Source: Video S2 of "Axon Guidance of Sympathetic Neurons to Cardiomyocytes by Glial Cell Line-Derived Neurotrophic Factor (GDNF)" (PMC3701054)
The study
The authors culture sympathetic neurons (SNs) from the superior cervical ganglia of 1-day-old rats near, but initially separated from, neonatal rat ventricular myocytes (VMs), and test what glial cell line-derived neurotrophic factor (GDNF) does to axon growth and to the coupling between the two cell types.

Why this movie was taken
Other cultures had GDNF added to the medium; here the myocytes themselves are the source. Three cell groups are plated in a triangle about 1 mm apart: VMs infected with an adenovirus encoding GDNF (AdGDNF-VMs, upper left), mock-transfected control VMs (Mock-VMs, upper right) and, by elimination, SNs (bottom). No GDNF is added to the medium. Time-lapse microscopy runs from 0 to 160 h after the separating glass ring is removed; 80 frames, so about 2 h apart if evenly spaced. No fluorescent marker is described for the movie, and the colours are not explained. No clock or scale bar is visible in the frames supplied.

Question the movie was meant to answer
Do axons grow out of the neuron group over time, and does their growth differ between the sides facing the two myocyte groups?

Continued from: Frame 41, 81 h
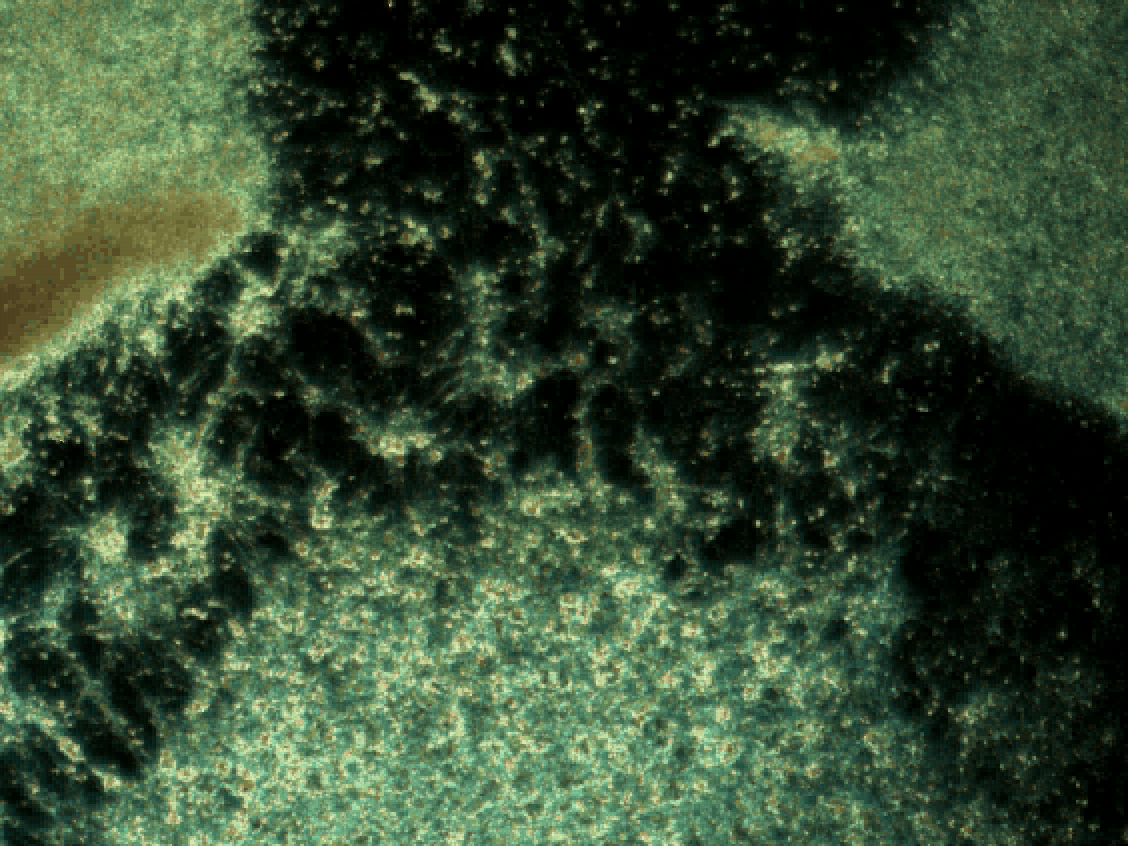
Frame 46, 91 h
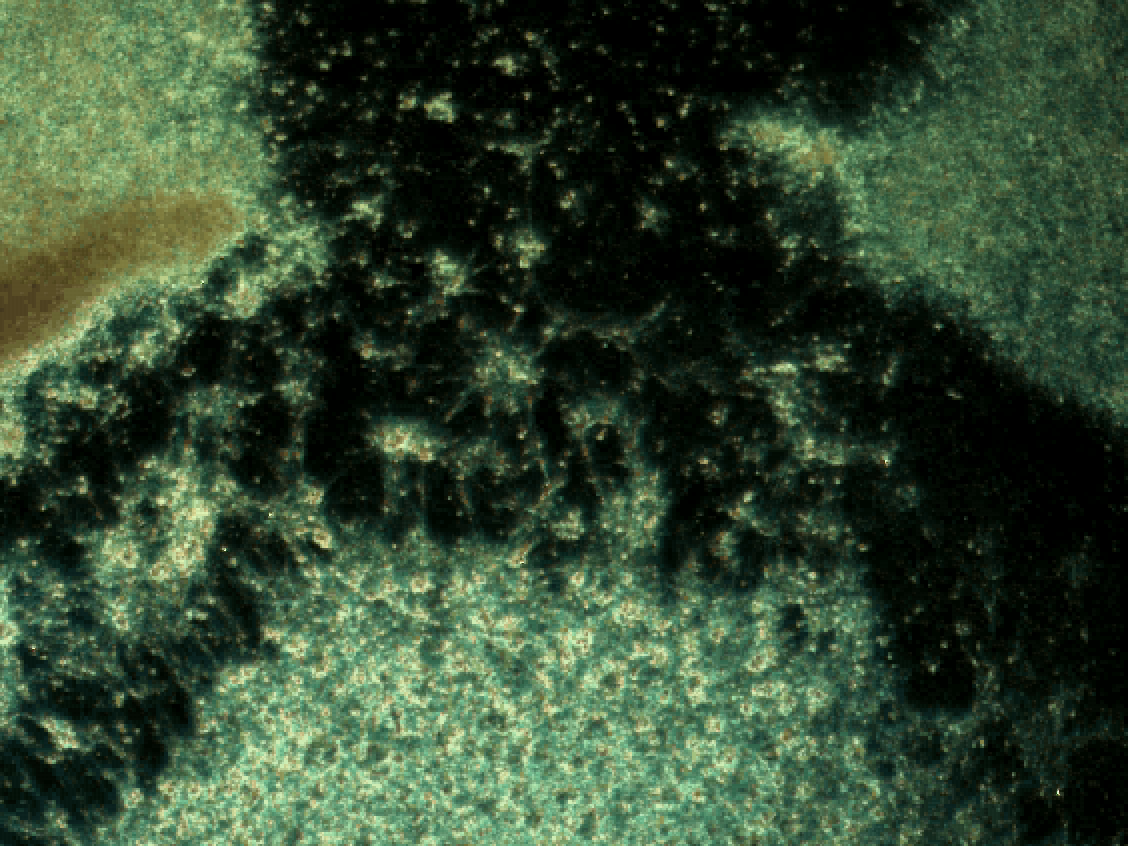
The neuron-side network is still under tension, and the main mass keeps losing ground centrally. Its front continues the retreat already under way while the clump just ahead stays nearly in place and compacts. Fine parallel strands span the widening gap from 85 h and lengthen as it opens. They are therefore probably neurite bundles or elongated cells drawn out between adhesions as the mass contracts, rather than newly growing axons.

Farther into the gap, the branching columns condense into separate clumps, some with radiating strands by 91 h, as expected of small aggregates of neurons or glia anchored by their processes.

The chain I called the clearest bridge at 81 h thins and breaks up, so it was not a stable connection, although material at the AdGDNF-VM corner persists and thickens somewhat. The Mock-VM-side cluster remains without crossing, and the neuron flank beside it recedes further. The asymmetry still fits GDNF attraction, but this interval shows mostly contraction rather than directed growth.

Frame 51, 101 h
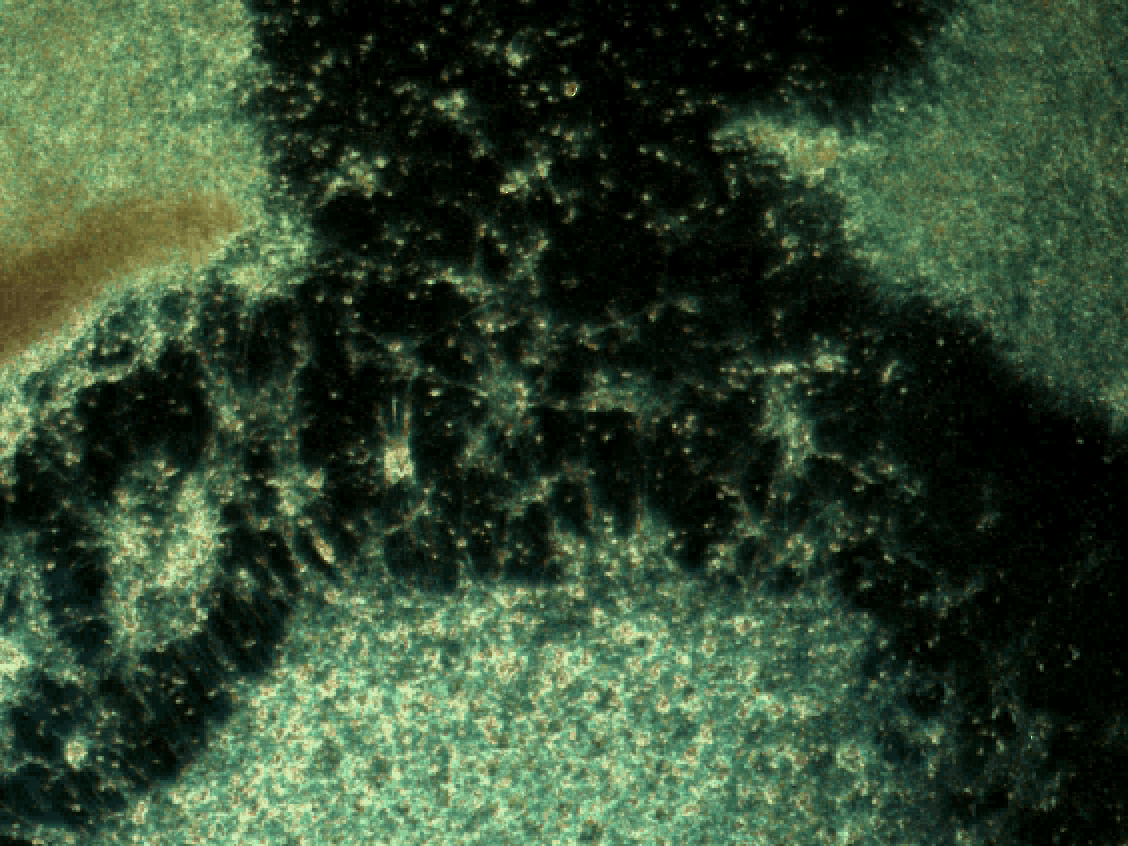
The neuron-side network is still contracting, and tension now sharpens its geometry. The main mass draws back faster than before, by around 0.1 mm over the interval at its central front, and its edge becomes smoother. Facing the AdGDNF-VMs, the island keeps a small hole until about 97 h, then fills it and elongates; rounded gaps persist around it, and the one facing the mass is crossed by parallel strands like guy-lines. A smaller clump ahead of the front narrows and by 101 h bears straight, taut-looking strands, as expected of an aggregate anchored by bundled neurites or elongated glia.

In the centre, a mesh of clumps and strands around 95–97 h partly breaks up again, so I see no lasting advance.

Material at the AdGDNF-VM corner merges more closely with the myocyte margin, and a loose column links that margin to the network below, though contact by axons cannot be resolved. The Mock-VM-side cluster sends out short side strands from about 95 h, but none clearly crosses. The asymmetry persists without new evidence that GDNF, rather than the denser start, caused it.

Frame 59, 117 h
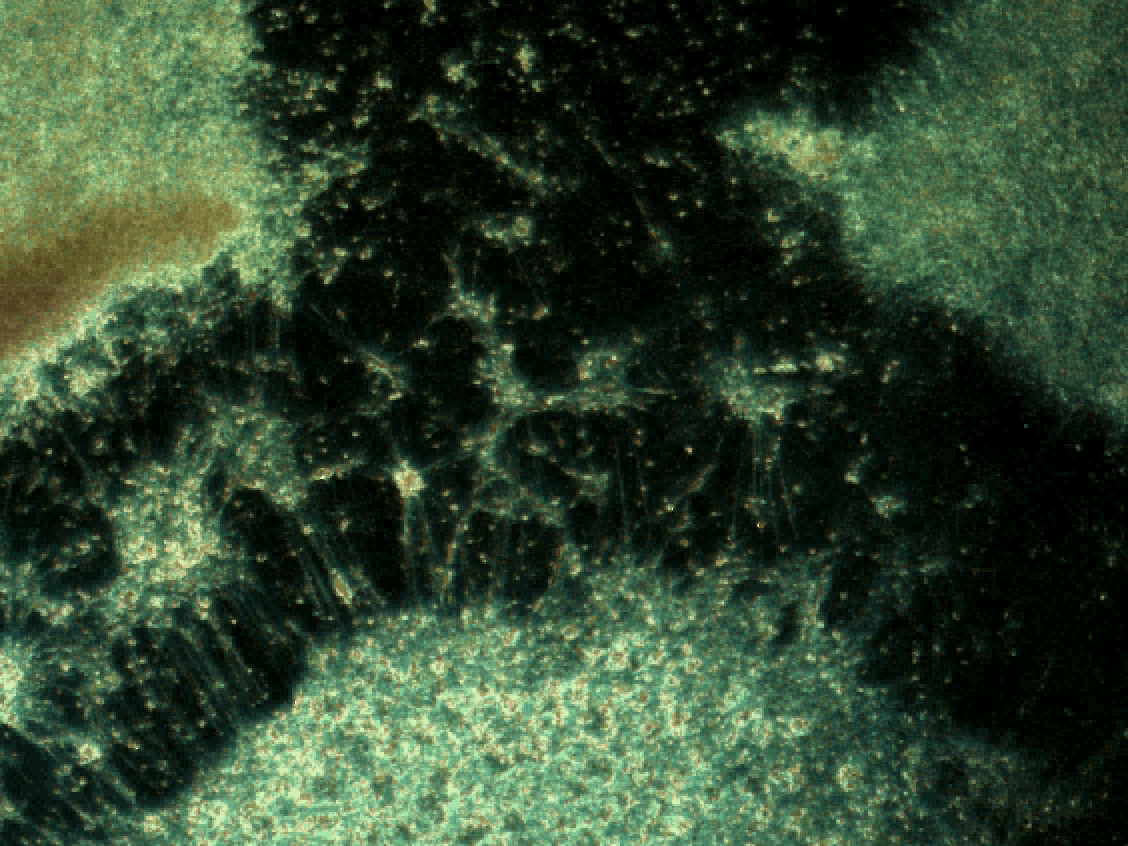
The network is tightening into a net of compact nodes and taut cables. Facing the AdGDNF-VMs, the elongated island rounds up by 107–109 h, and the loose column that linked it to the myocyte margin gathers into a patch fused to the island. That column was therefore another temporary bridge, leaving only faint strands at the margin. The neuron mass keeps receding, by a further 0.1 mm or more, and the parallel strands spanning the gap lengthen and sharpen, most clearly by 115–117 h, as expected of neurite bundles or elongated glia under load. The small clump ahead of the front rounds into a node tethered to the mass and, by 115 h, sideways to the patch. It is dragged back more slowly than the mass, so its hold on the dish is yielding.

Central clumps join into branching cables. The Mock-VM-side cluster compacts, with fine strands back to the mass, and slides roughly 0.1 mm back toward the centre, away from the Mock-VM side. Such pulling on both flanks is not specific to GDNF. Long, straight strands appear deeper in the gap at 117 h. They could be new axon bundles or elongated migrating cells, but their origin is unresolved, and being so recent they may not last. None clearly reaches the Mock-VMs.

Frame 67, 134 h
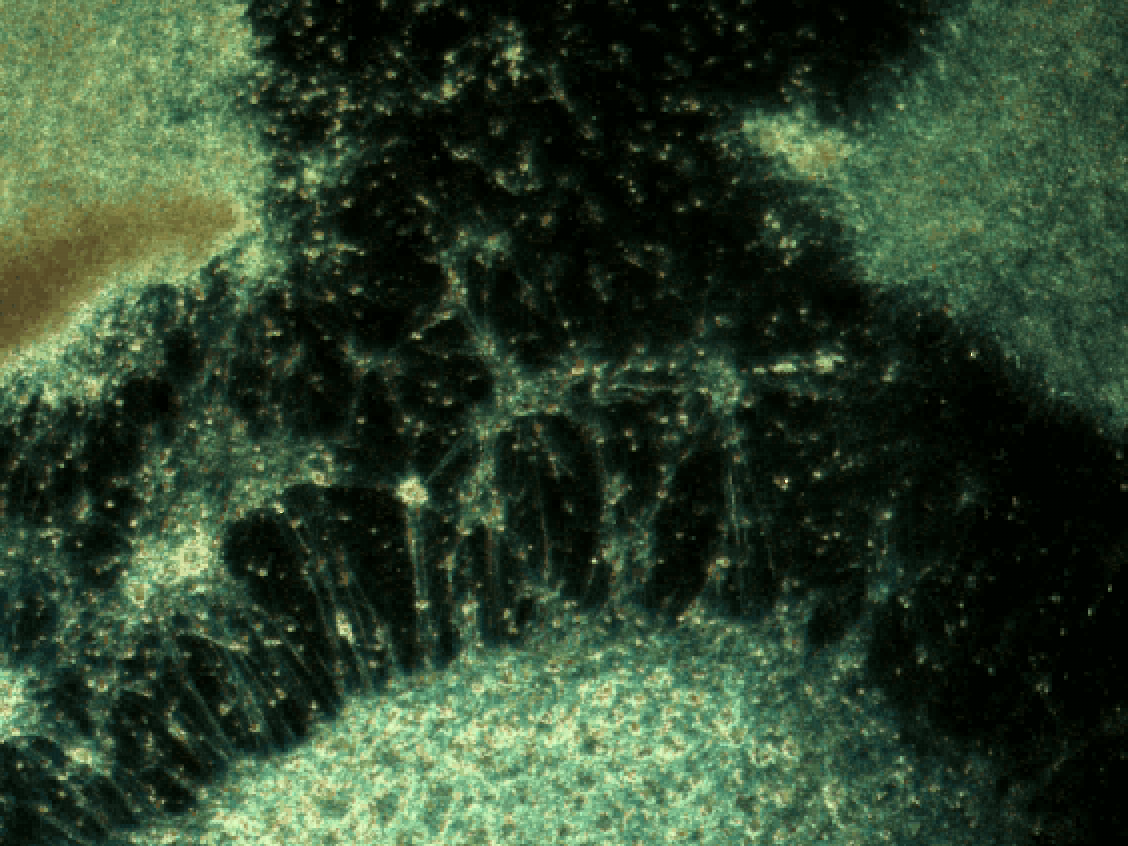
The neuron mass keeps contracting, and its retreat now stretches the surrounding network. Its front draws back steadily into a smoother dome, while the node ahead of it follows only slightly and then holds, so the tethers between them lengthen. A spindle-shaped clump on neighbouring strands drifts back with the front, as if those cables carry the pull, although a migrating cell could do the same. Centrally, the meshwork opens into rounded gaps bordered by arched edges, the shape expected where contractile tissue hangs between fixed anchors.

By 132–134 h, a cable more continuously joins the central network to the Mock-VM-side cluster, which thins into long strands back to the mass. The cluster slides about another 0.1 mm toward the centre, probably pulled along this cable; its connection is therefore drawing it away from the Mock-VM side rather than into the myocytes. The deep straight strands outlasted my caution, staying visible to about 128 h before fading.

Toward the AdGDNF-VMs, the island narrows and loose material again bridges to the margin. The side difference persists, but it reflects anchoring and tension at least as much as directed axon growth.

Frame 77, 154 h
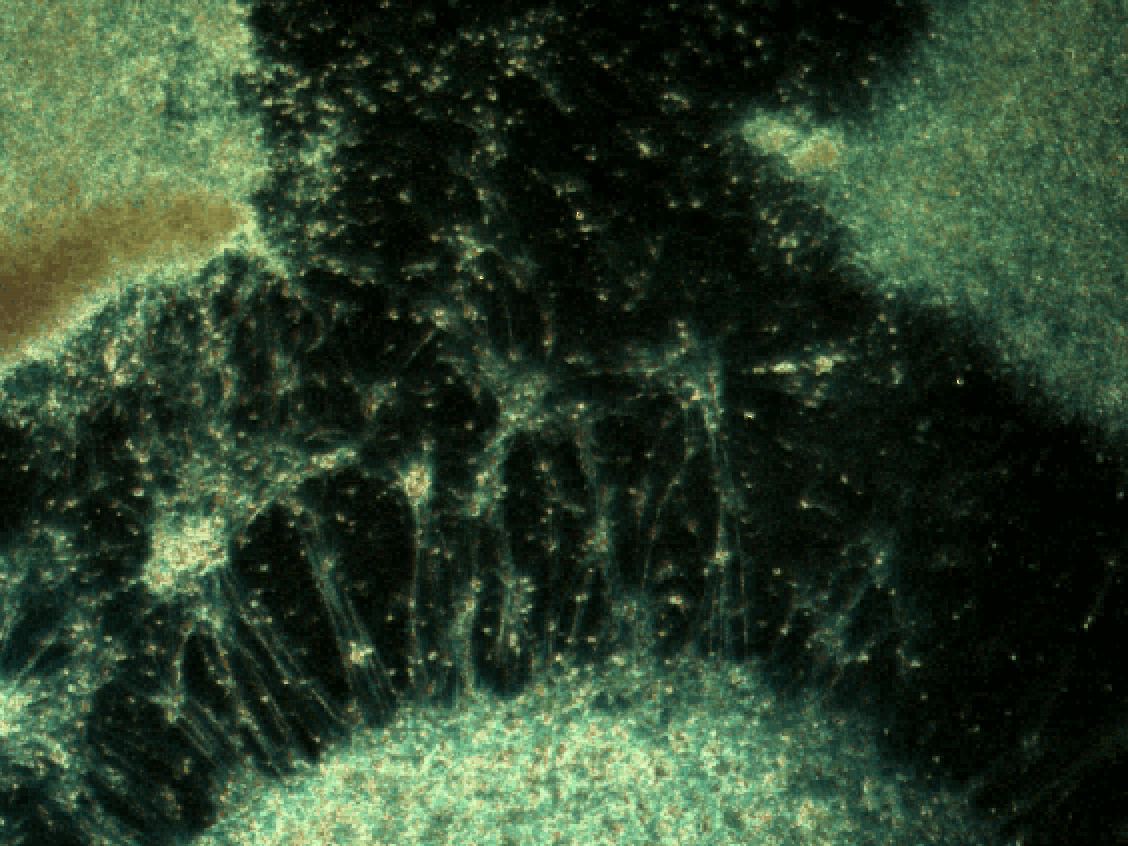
The neuron mass is still pulling back, and the network it left behind is being drawn into longer, thinner cables. Its dome recedes across the whole front, and the spindle-shaped clump on the strands drifts back with it. The node ahead of the front loses most of its sideways link to the central network yet stays in place, so it is probably anchored to the dish rather than held up by its neighbours. Its tether lengthens and thins.

Facing the AdGDNF-VMs, the island rounds into a compact clump with strands fanning back to the mass, and loose material still spans to the margin. Clumps in the centre become upright cables bordering arched gaps, as expected under tension.

The Mock-VM-side cluster creeps a little farther toward the centre, even as the cable joining it to the central network fades again; its strands to the mass may carry enough of the pull. Retreat leaves a branched wisp stranded on that flank, still short of the myocytes. The side difference persists, but no axon–myocyte contact can be resolved.

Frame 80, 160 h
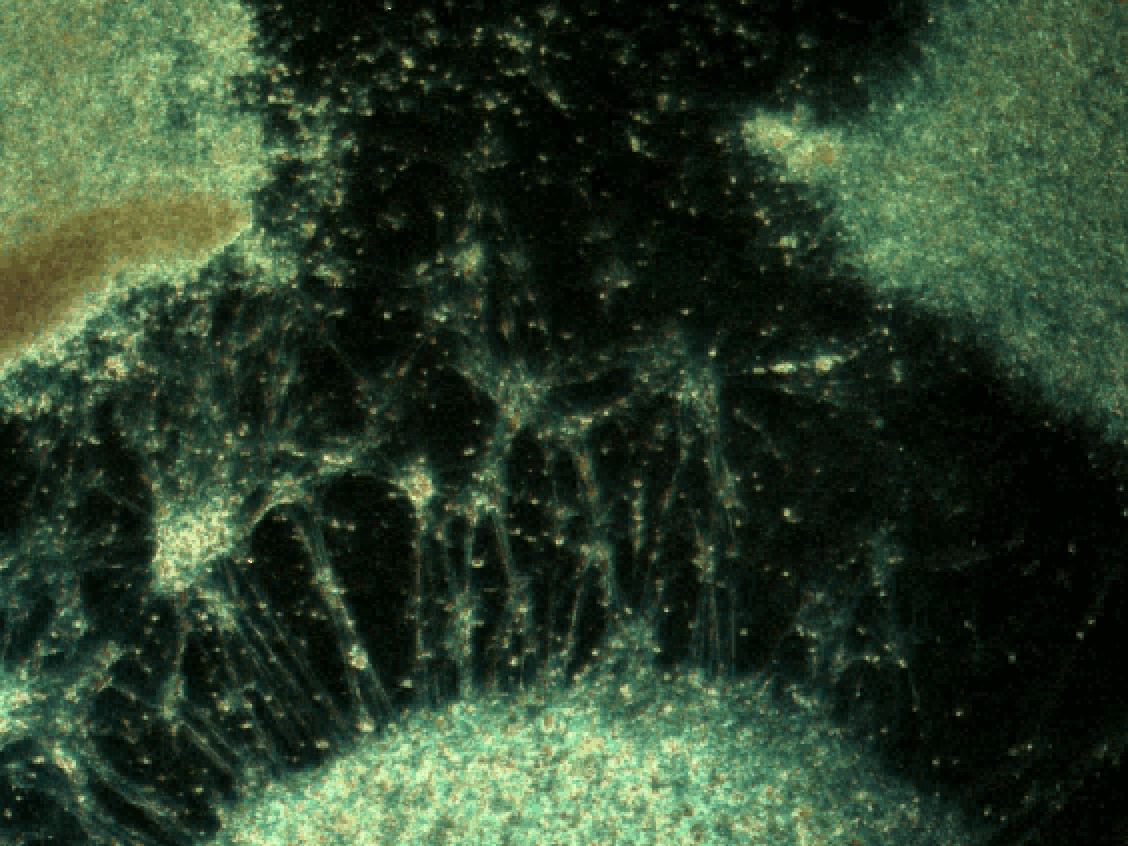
The network is ending the recording as a tensioned web rather than an advancing front. The neuron mass draws back only slightly, and its cables hold. Facing the AdGDNF-VMs, several parallel strands gather by 158–160 h into a thicker, beaded cable, probably neurites or elongated glia zippering together by adhesion. An arched band separates from the island's edge, and the node regains a curved link to the patch beside it. Curved edges between fixed points again suggest pull, although these sideways links have come and gone before.

Centrally, a crosslink between two clumps becomes clearer. Toward the Mock-VMs, the short horizontal strands and the stranded wisp persist without clearly crossing.

Overall, processes or cells did extend from the neuron group, and more material spans the AdGDNF side throughout, consistent with GDNF attraction. The denser start, cell migration and contraction remain alternatives, and without markers this movie cannot show that axons innervated the myocytes.

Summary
Target-derived factors can attract sympathetic axons or keep them alive; here the AdGDNF-VMs should add a local GDNF source. Growth up to 6 h cannot be judged, because the 6 h frame nearly repeats the 0 h one. By 8 h the neuron front had advanced roughly 0.3 mm (taking the gap as 1 mm), well beyond the small effect of reframing and too far for 2 h of axon growth, so the recording was probably interrupted. A meshwork of neurites, non-neuronal cells or both then advanced slowly to 28 h and thickened to 36 h, including on the Mock-facing side. From about 45 h the network condensed, most densely facing the AdGDNF-VMs, while a cluster on the other flank moved outward until about 75 h. The mass drew back on the Mock flank first and across its front from about 60–67 h, faster after 90 h. It withdrew about two-thirds of the original gap width, leaving a smooth dome tethered by long cables to nodes. Contraction against anchored nodes, probably through adhesive neurite bundles and glia or fibroblasts, explains this shape better than continuous outgrowth. The myocyte sheets stayed largely in place.

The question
Partly. Material did extend from the neuron group into the gap (compare 0, 8 and 28 h), and long strands are clear at 117 and 160 h, although their identity as axons is inferred. The sides differ: clumps and cables are denser toward the AdGDNF-VMs, with loose material reaching their margin, while the outer Mock-VM flank becomes nearly empty and no strand clearly crosses (81, 117, 160 h). This fits GDNF attraction. It does not establish it: that side began with more scattered cells, the Mock-side cluster first moved outward and then slid back from about 100 h, and retreat of the mass lengthened strands on both flanks. Cells leaving the myocyte sheet could also supply the bridging material. Axon–myocyte contact cannot be resolved, and this is one culture.

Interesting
First, the neuron mass retreats while its strands lengthen (from about 67 h to 160 h). Axons may be lengthening by stretch, so length measured from the mass edge would overstate tip growth. In olfactory explants, contraction of the explant likewise pulls on the axon network (PMC5478281). In the companion NGF culture, neurons also gather into a dense clump tethered by cables by 50 h, so aggregation does not need added GDNF. I am confident of the retreat, moderately of tension. Cutting single strands with a laser and watching recoil, or inhibiting myosin II, would test it.

Second, anchorage is partial. The node ahead of the front was dragged back about half as far as the mass between 91 and 124 h, then held, while the Mock-side cluster slid roughly 0.3 mm toward the centre after 100 h. Glia or fibroblasts may set how firmly each node grips; this is a guess. Staining for tyrosine hydroxylase, S100 and vimentin, or depleting dividing cells, would test it.

Third, the Mock flank gains material early and then loses it, while material persists opposite. GDNF may preserve cells or adhesion rather than steer axons; confidence is low given the uneven start. Death markers, RET inhibition, even plating and swapping the myocyte positions would separate survival from attraction.

